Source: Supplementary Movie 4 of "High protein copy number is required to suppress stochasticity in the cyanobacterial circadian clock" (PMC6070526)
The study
The authors engineered Synechococcus elongatus PCC 7942 so that the amounts of the clock proteins KaiA, KaiB and KaiC can be set from outside, and followed clock output in single cells. The native kai genes are replaced by copies whose translation is turned up by theophylline (riboswitch); kaiA transcription is also IPTG-inducible. This removes the natural transcriptional feedback on the kai genes.

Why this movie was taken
It shows the tunable strain in 1 μM IPTG and 23 μM theophylline, the lowest of three doses filmed (the others are 92 and 370 μM; wild type is filmed separately). Yellow is EYFP-SsrA fluorescence expressed from the circadian kaiBC promoter, which reports clock state. Cells had two 12 h:12 h light/dark cycles beforehand, then grew under an agar pad at 30 °C in continuous light. Single panel; the printed clock runs from 0 to 159 h over 160 frames, about one per hour. Scale bar 5 μm.

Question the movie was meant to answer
How does reporter brightness behave over time in individual cells and their descendants at this inducer dose, and how do cells in one microcolony compare with each other?

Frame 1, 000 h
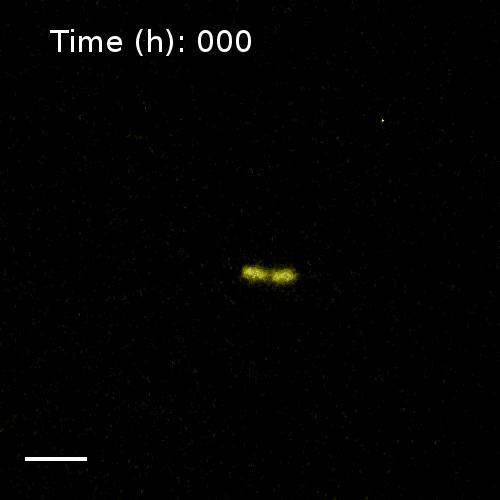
The founder of this microcolony is a rod-shaped Synechococcus carrying a clock built from three proteins. From other work, KaiA drives KaiC to phosphorylate itself over the day; phosphorylated KaiC then recruits KaiB, which sequesters KaiA and lets KaiC dephosphorylate, giving a cycle of about 24 h. KaiC's state is passed through SasA and CikA to the regulator RpaA, which drives the kaiBC promoter, normally toward a peak around dusk. Here that promoter makes EYFP with an SsrA degradation tag, so old reporter is destroyed and brightness should follow recent promoter activity.

In wild type, the promoter also replenishes KaiB and KaiC. In this strain, that loop is cut and the inducers set Kai supply. At the lowest dose, each cell probably holds few Kai proteins, so random synthesis and uneven partitioning at division could let sister clocks drift apart, or weaken the rhythm. The movie tests this in constant light, after light/dark cycles meant to set a common phase.

At 0 h the promoter has clearly been active: EYFP fills a rod about 4.5 μm long. Its dimmer middle suggests a cell close to dividing or two newly separated daughters. Both halves are similarly bright, as expected from a shared cytoplasm. One frame cannot show whether expression is rising or falling.

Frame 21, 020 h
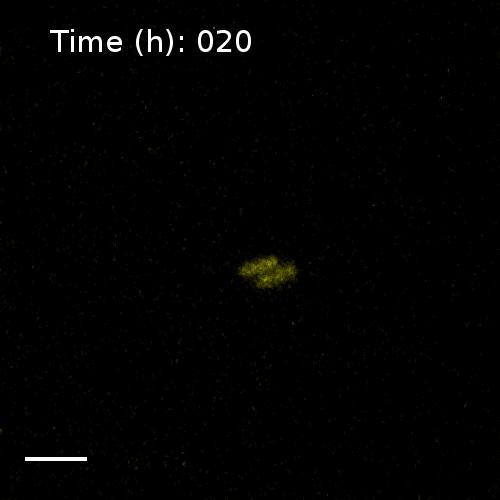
The two sister cells carry kaiBC promoter output through a rise and fall together: EYFP brightens modestly until about 9 h, then drops steadily from about 10 h, leaving both clearly dimmer by 20 h. Probably their KaiC moved past the state that supports RpaA activation, so synthesis fell while proteases cleared the SsrA-tagged EYFP. Growth also dilutes the reporter, but each sister lengthened only from roughly 2.2 to a little over 3 μm, so dilution probably explains just part of the loss. Bleaching alone would not produce the early rise.

The dim middle at 0 h was indeed the division site: the halves separate visibly by 3 h, then slide alongside each other as they elongate. Neither sister shows a lasting midcell gap by 20 h, so the next division has not visibly begun.

The sisters' similar timing fits a shared inherited phase. One peak, however, cannot distinguish a sustained clock from a response carried over from the light/dark cycles; a second rise would be more telling.

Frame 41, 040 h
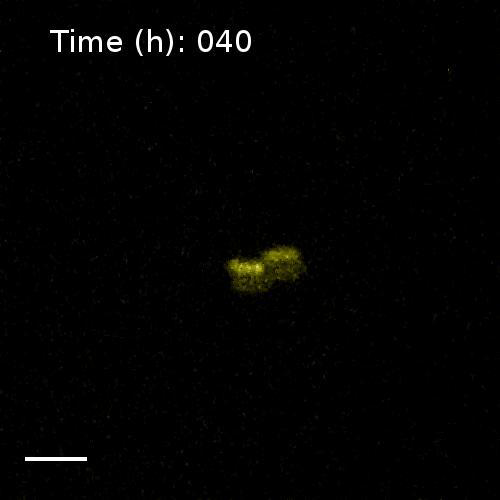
The kaiBC promoter switches back on in this lineage, but unequally between the two sister families. EYFP stays low from about 28 to 35 h, then climbs quickly from about 36 h in the two upper cells, most strongly the left one, while the two below stay dim through 40 h. Both sisters have divided by 37 h, so the bright pair are probably daughters of the upper sister and the dim pair daughters of the lower one.

If so, each pair inherited a similar clock state while the two families drifted apart, weakening the earlier impression of a lasting shared phase. Scarce Kai proteins could cause this by making KaiC phosphorylation run at different speeds, although a difference in rhythm strength would look the same so far.

Renewed synthesis argues against a simple one-time decay. It is late, however: after a peak near 9 h, a 24 h clock would peak near 33 h, when these cells are at their minimum.

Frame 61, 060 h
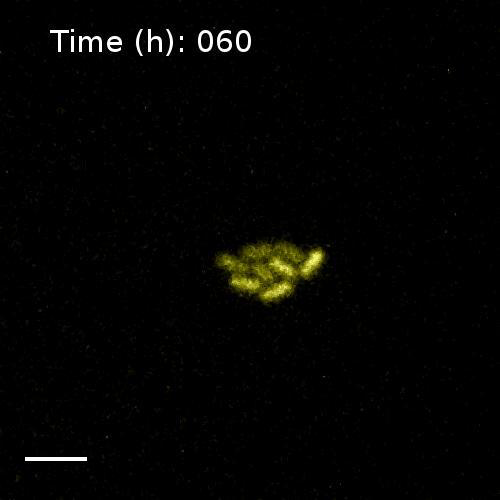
The two families now run nearly opposite halves of the reporter cycle. EYFP in the upper pair peaks around 47–50 h and fades by 57–60 h, while the lower pair stays dim through 47 h, rises from about 50 h and becomes the brighter family by 57 h. Following the divisions, the four brightest of about eight cells at 60 h are probably the lower sister's granddaughters, two at the right and two along the bottom.

This favours a timing difference over a weaker rhythm in the lower family, whose promoter fires just as strongly, perhaps 10 h or more later. Because these cells touch and share light and inducer, the cause is probably internal: chance differences in Kai supply, then inherited KaiC states. Near relatives still broadly match.

The upper family's peaks are about 40 h apart, suggesting a slowed, stalled or skipped cycle, although light/dark carryover could have shaped the first peak.

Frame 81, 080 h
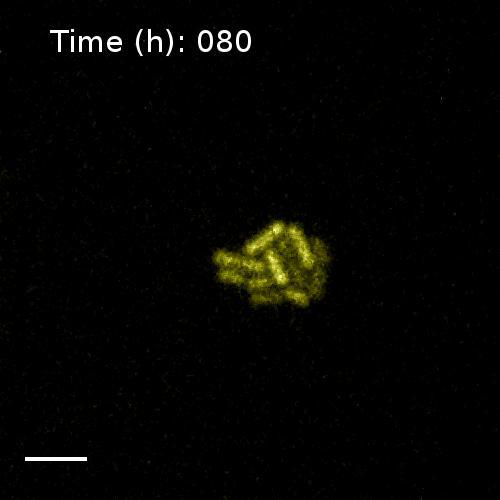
The individual clocks keep cycling while the microcolony loses its common timing. EYFP falls in the four cells that were bright at 60 h, so that by 67–69 h the microcolony looks nearly uniform, as their promoters shut down while others restart. A cell at the upper edge and one at the left then brighten by 70–73 h, followed by the central and upper-left cells at 77–80 h, while the right-edge cells go dim.

Followed from hour to hour, all four newly bright cells, including the crowded central one, are granddaughters of the upper sister, whose family peaked at 47–50 h. Their return after roughly 25–32 h suggests a near-circadian rhythm, and makes the earlier 40 h gap look like an irregular cycle rather than a fixed slow period. Family therefore still predicts which cells are bright, but the four rises are now spread over several hours, as expected if chance Kai differences accumulate over generations. One cell at the lower edge, from the other family, is already brightening by 80 h, so the gap between families is not perfectly clean.

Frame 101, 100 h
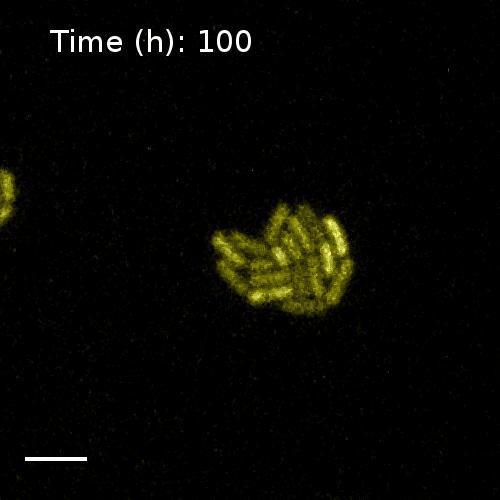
The kaiBC promoter now peaks cell by cell, so some part of the microcolony is always switching on while another switches off. EYFP in the upper-left cells stays high to about 87 h, then fades. The lower-right cell brightens from 83 to 90 h and dims by about 93 h. A cell inside the upper edge becomes the brightest of all at 88–92 h, cells along the lower edge and left follow, the right-edge cell peaks around 90–94 h, and two cells at the upper right become brightest only by 97–100 h.

The cells bright around 86–94 h descend from the family bright at 57–60 h, so most of that family returns after about 30 h. The outer upper-right cell belongs to it too, as sister of the right-edge cell, yet it returns only after about 40 h. Sisters from one division have thus separated by around 10 h. Its inner neighbour instead comes from the upper-edge cell of the other family, bright at about 75 h, so touching cells can share a phase without being close kin.

The sequence along the right edge could suggest a signal passing between cells, but bright cells still touch dim ones, and other work finds no intercellular coupling between clocks in this species (PMC12280161). Inherited phase with accumulating drift is likelier. The microcolony keeps expanding, so dimming reflects promoter state rather than general failure.

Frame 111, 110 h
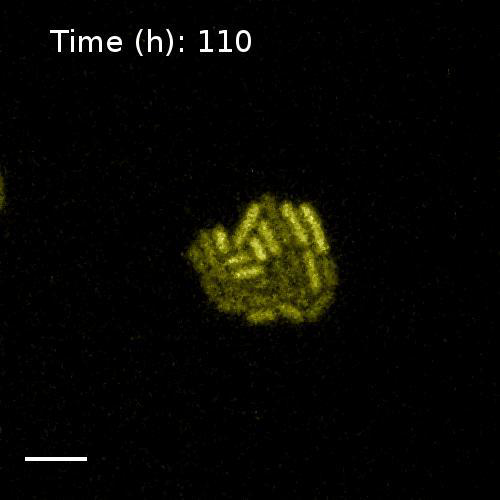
The kaiBC promoter switches on in a new group of cells as an earlier group switches off, so individual rhythms persist past four days without common timing. EYFP fades in the upper-left cell and in the lower-left cell that was bright at 100 h. The lower-left cell divides by about 104–105 h, and both daughters go on dimming, the left one a few hours behind the right, as expected if division hands on KaiC state rather than resetting it.

A short central cell brightens from about 100 h, cells around the notch and others in the centre follow from about 105 h, and two end-to-end cells at the lower edge follow by 110 h. The notch and central cells descend from those bright at about 74–87 h, so they return after roughly 27–30 h, again near-circadian. The outer upper-right cell stays bright while its inner neighbour fades, and the next cell along is only now rising. Those last two are sisters, born at about 83–85 h from one bright cell, yet one has passed its peak while the other is still climbing. Recent shared ancestry therefore explains some small clusters, but a single generation can also pull sisters well apart.

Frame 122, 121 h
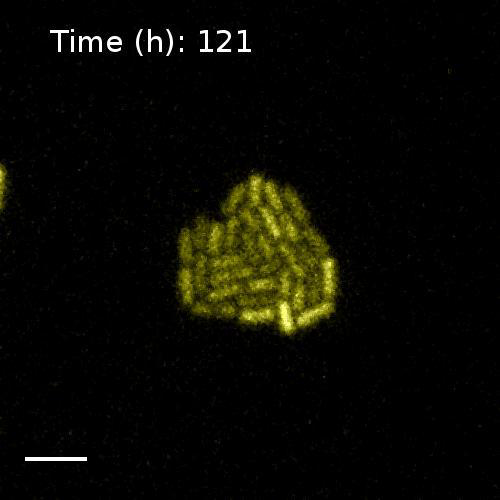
The kaiBC promoter keeps handing activity from one set of cells to the next, and cells along the lower and right edges now take their turn. The two end-to-end cells at the lower edge brighten together to about 114 h, but the right one then becomes clearly brighter and is still strong at 121 h while its neighbour softens. They are probably sisters, both from the lower-right cell that was bright near 88–90 h, so a shared KaiC state aligned their rise about 30 h later, and small differences in Kai supply may already be separating them. The right-edge and lower-right cells follow from about 116 h. They descend from the right-edge cell that peaked around 90–94 h, and so return after roughly 28–30 h, again near-circadian.

Cells at the notch and centre fade, while the apex and left edge begin a modest rise by 119–121 h. At the upper right, the outer cell dims by 114 h while the cell that was only starting to rise at 110 h stays bright from about 112 to 118 h. It therefore peaks roughly 10 h after its sister, which was brightest around 102–106 h. Many interior cells show intermediate EYFP, which could be mixed phases, weaker rhythms or light blurring between packed neighbours.

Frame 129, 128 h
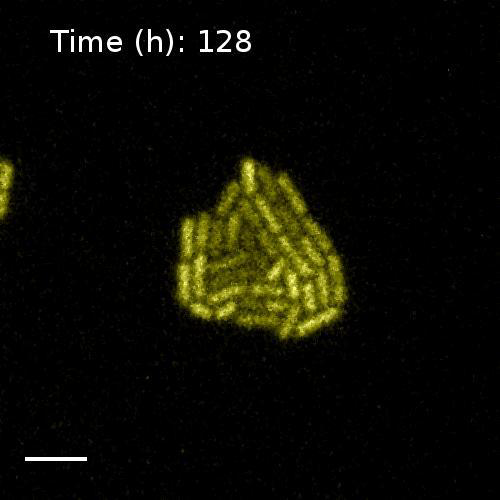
The kaiBC promoter now switches on along the left flank and at the apex while it shuts down along the lower edge, so cells still cycle without common timing after five days. The brightest lower-edge cell loses most of its EYFP by 126 h, following the neighbour that softened earlier. They are probably sisters, and differ by only a few hours, a small drift beside the gaps between families.

The left-edge cells, the file just inside them and the lower-left cells brighten together from about 120–124 h. This shared phase is not shared ancestry. The lower-left and lower left-edge cells belong to the lower sister's family, last bright around 90–98 h, and return after about 35 h; the inner file belongs to the upper sister's family, last bright near 100 h, and returns after about 30 h. Clocks that were apart have drifted into step, as independent oscillators of different speed will. The right-edge cell fades from about 125 h, while the adjoining lower-right cell stays bright and cells just inside them rise by 127–128 h.

The centre is now dim and much of the rim bright, which could suggest a positional effect on expression, but the dimming lower edge and rising interior cells favour internal, drifting phases.

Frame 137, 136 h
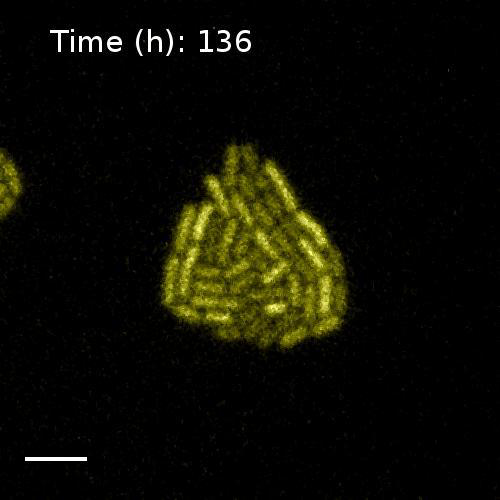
The kaiBC promoter now switches on along the upper right flank and just inside it, while it winds down at the apex and in the lower-right cell. EYFP in the flank cells climbs from about 132 h and stays high at 136 h. If the outermost upper-right cell is the one bright around 100–110 h, or its descendant, it returns after roughly 30 h, so its rhythm has continued in its slow, near-circadian range.

The long lower-right cell appears to divide by about 135 h, and both apparent daughters are similarly dimmed, again as expected if they inherit one KaiC state. On the left, the outer file softens while the inner file stays bright and its uppermost cell strengthens, so files that began rising together are now slightly offset, probably by a few hours.

A short cell near the lower centre also brightens by 132 h beside dim neighbours, while parts of the rim fade. This further weakens the positional explanation and favours independent internal clocks.

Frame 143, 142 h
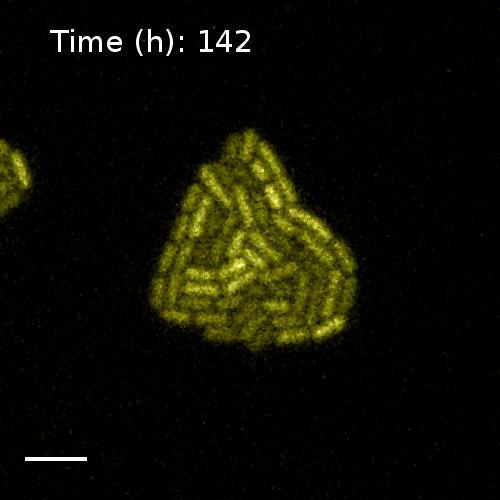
The kaiBC promoter now switches on in the centre of the microcolony as the inner left file and the cells just inside the right edge wind down. EYFP rises from about 137 h in a few central cells, then spreads in time, though probably not by signalling, to the stacked cells beside them by 141–142 h. If these descend from the central cells that brightened near 105 h, they return after roughly 30–35 h, though their ancestry is uncertain. This interior was dim at 128 h, so its revival is further evidence against a fixed positional effect.

Cells just inside the upper right flank follow from about 139 h, lagging their outer neighbours by several hours. The short lower-centre cell fades after about 10 h, as expected for a transient clock-driven pulse.

One correction: the lower-right daughters have not continued dimming together. The corner cell brightens again while its partner stays weaker, so either their states have begun to diverge or the earlier dip was only a brief fluctuation.

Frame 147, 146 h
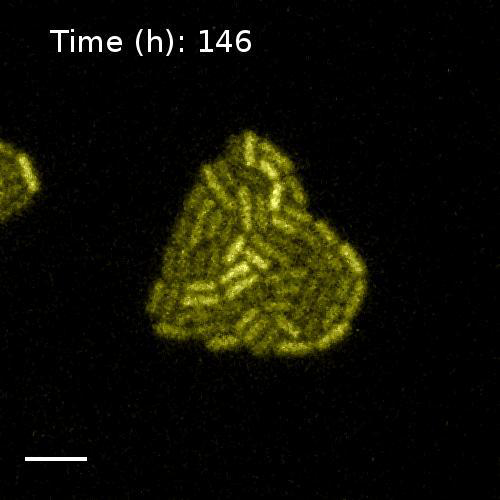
The kaiBC promoter stays active in the central stack and the short cells inside the upper right flank, while the left files and the file inside the right edge shut down further. EYFP has now lasted several hours in the central cells, so this is a sustained clock phase rather than a brief burst. The long outer cell at the upper right appears to divide by about 144 h, and its two apparent daughters dim alike beside their bright inner neighbours, again as expected if division passes on KaiC state without resetting it.

One apex cell brightens from about 143 h, and lower-edge cells begin a modest rise by 145–146 h. At least one of the latter descends from the lower-edge cell that was brightest near 120 h and had begun its previous rise around 110 h. Its next cycle therefore starts about 35 h later, clearly slower than a day. The lower-right corner cell fades toward its partner's level, so their divergence was probably small. The separate microcolony nearby also holds a bright cell beside dim ones, so such mixing is not peculiar to this founder.

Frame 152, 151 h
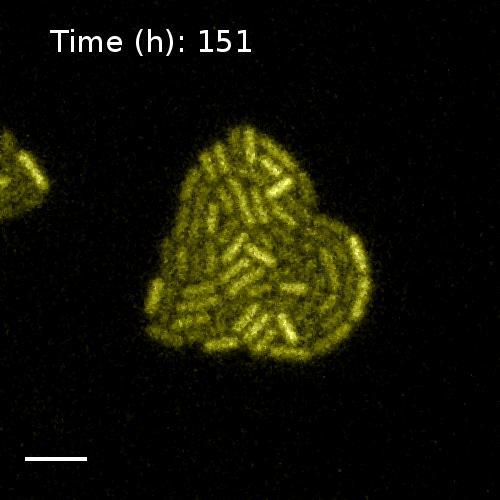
The kaiBC promoter now passes its peak in the central stack and switches on in the lower centre and at the left margin. EYFP in the stack fades from about 149 h, roughly 10 h after it rose, with the two stacked files at its left dimming most and the slanted cell at its right holding out longest. Close neighbours thus leave the same phase a few hours apart, probably through small differences in Kai supply.

A short cell in the lower centre brightens steadily from 147 h, its parallel neighbours follow, and a lone cell between them and the right edge rises beside dim cells. The right-edge cells strengthen as the lower-right corner fades. If they descend from those bright around 116–125 h, their return takes about 30 h, again near-circadian.

The brightest cell inside the upper right flank pivots as growing neighbours push it, yet stays bright, so its output seems to depend on internal clock state rather than its packing.

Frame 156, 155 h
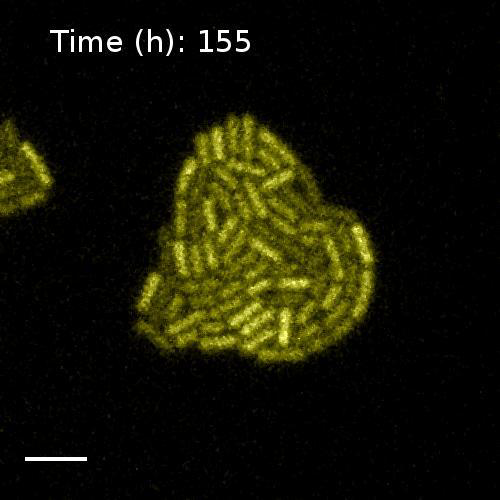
The kaiBC promoter switches back on along the left flank, in the outer cell near its top from about 152 h and in the file below from about 153 h. If these descend from the left-flank cells that rose together near 124 h, they return after roughly 30 h, so this lineage keeps a near-circadian rhythm into a seventh day. The file just inside the right edge also strengthens by 154–155 h, about 27 h after its apparent predecessors rose. Slightly sharper focus late in the interval may exaggerate these gains, but it would not explain cells dimming at the same time.

The brightest cell inside the upper right flank fades from about 153 h, showing that its output was a long pulse rather than permanent expression. The central stack keeps dimming, its slanted cell last, while the short lower-centre cells stay bright and a neighbour beside the lone horizontal cell joins them. Neighbours thus still occupy different phases, as expected from internal drift without effective coupling.

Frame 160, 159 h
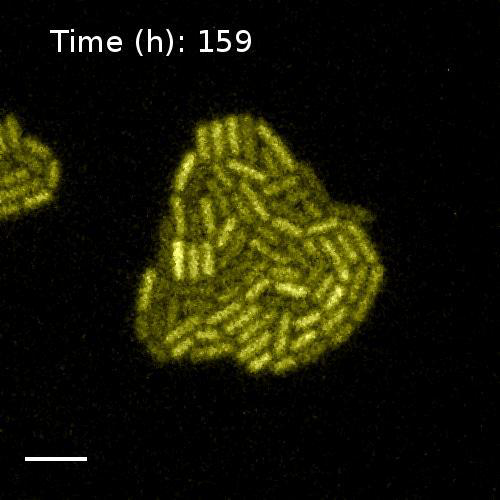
The cells end the movie still cycling without common timing. The kaiBC promoter strengthens in three upright parallel cells at the left flank, where the outermost gains EYFP steadily and is the brightest cell by 159 h while its partners follow more weakly. Although side by side, they are probably not close kin: the outermost descends from the inner left file that was bright around 128–136 h, returning after about 25 h, while its partners come from the other branch of the upper sister's family. Their agreement may thus be a chance meeting of phases rather than a shared inherited KaiC state. Cells just inside the right edge and at the lower right also brighten from about 157 h, as the outer right-edge cells and the upright lower-centre cell dim. At the lower edge, a long cell divides by 156–157 h, and both apparent daughters then brighten, so division again leaves their timing roughly aligned.

At this dose, then, individual promoters keep switching on and off for nearly a week, while shared phase survives only in small groups, some of close kin and some apparently by chance. The intervals remain approximate because ancestry becomes harder to follow in the crowd. Low Kai supply is a plausible cause of the drift, but this movie alone cannot establish it without the higher doses and wild type.

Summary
Each Synechococcus cell runs its own clock: the KaiC phosphorylation cycle, driven by KaiA and reversed through KaiB, acts through RpaA on the kaiBC promoter. Degradable EYFP reports recent promoter activity, and the inducers set Kai supply, without native transcriptional feedback.

The founder appeared near division at 0 h. Its two daughters brightened until about 9 h and dimmed together to a minimum near 28–35 h. The two sister families then separated: one peaked around 47–52 h, the other nearer 60 h. At 75–82 h and again at 86–94 h family still largely predicted which cells were bright, but timing also spread within families, and from about 100 h some cells were always switching on as others switched off. Daughters usually started alike after division, so clock state is probably inherited and then drifts; in two sister pairs born near 80 h, the next peaks were already about 10 h apart. Bright cells touching dim ones give no sign of effective coupling. Scarce Kai proteins could make the clocks noisy, but the movie does not measure Kai levels.

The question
The movie answers this largely. Individual cells and their descendants show repeated rises and falls in reporter brightness, apparently 25–40 h apart and typically a little over 30 h. Cells in one microcolony start in step but lose common timing. The two halves match at 0 h, the families are out of step by 40–60 h, and bright and dim cells lie side by side at 80, 121, 146 and 159 h. In the last third of the movie the microcolony's average brightness varies by under a fifth, although single cells still rise and fall strongly. Small groups still match; some are close kin, others unrelated cells that happen to share a phase.

In the companion movies, wild type and the same strain at 370 μM theophylline brighten and dim nearly together about every 24–25 h to the end, while at 92 μM the microcolony is patchy and slower, near 30 h. Loss of feedback alone therefore does not explain the drift seen here; the ordering fits low Kai supply, though each condition is a single microcolony. Exact periods remain approximate because crowding makes late ancestry uncertain and blurs light between cells.

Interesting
The microcolony's area doubles roughly every 30 h, close to the apparent reporter interval. The cell cycle might therefore contribute to the pulses. I doubt it, because daughters often keep their parent's brightness through division, and at the highest dose the area doubles about every 21 h while the rhythm stays near 25 h. Tracking both cycles while changing growth rate with light would separate them.

The first interval was long in both families, about 40 h in one and 50 h in the other, but the next was roughly 25–32 h. The clocks may have stalled or skipped, perhaps while adjusting from light/dark cycles or to their Kai supply. Confidence is low, as both families come from one founder. Many founders, with and without prior entrainment, would test it.

Some sisters stay within a few hours of each other, such as the lower-edge pair at 114–121 h, while others differ by about 10 h at the next peak. Unequal Kai partitioning could be the cause, or later noise in synthesis. The divergence is fairly clear, its cause is not. Fluorescently tagged KaiC with lineage tracking could test whether inherited protein differences predict phase differences.

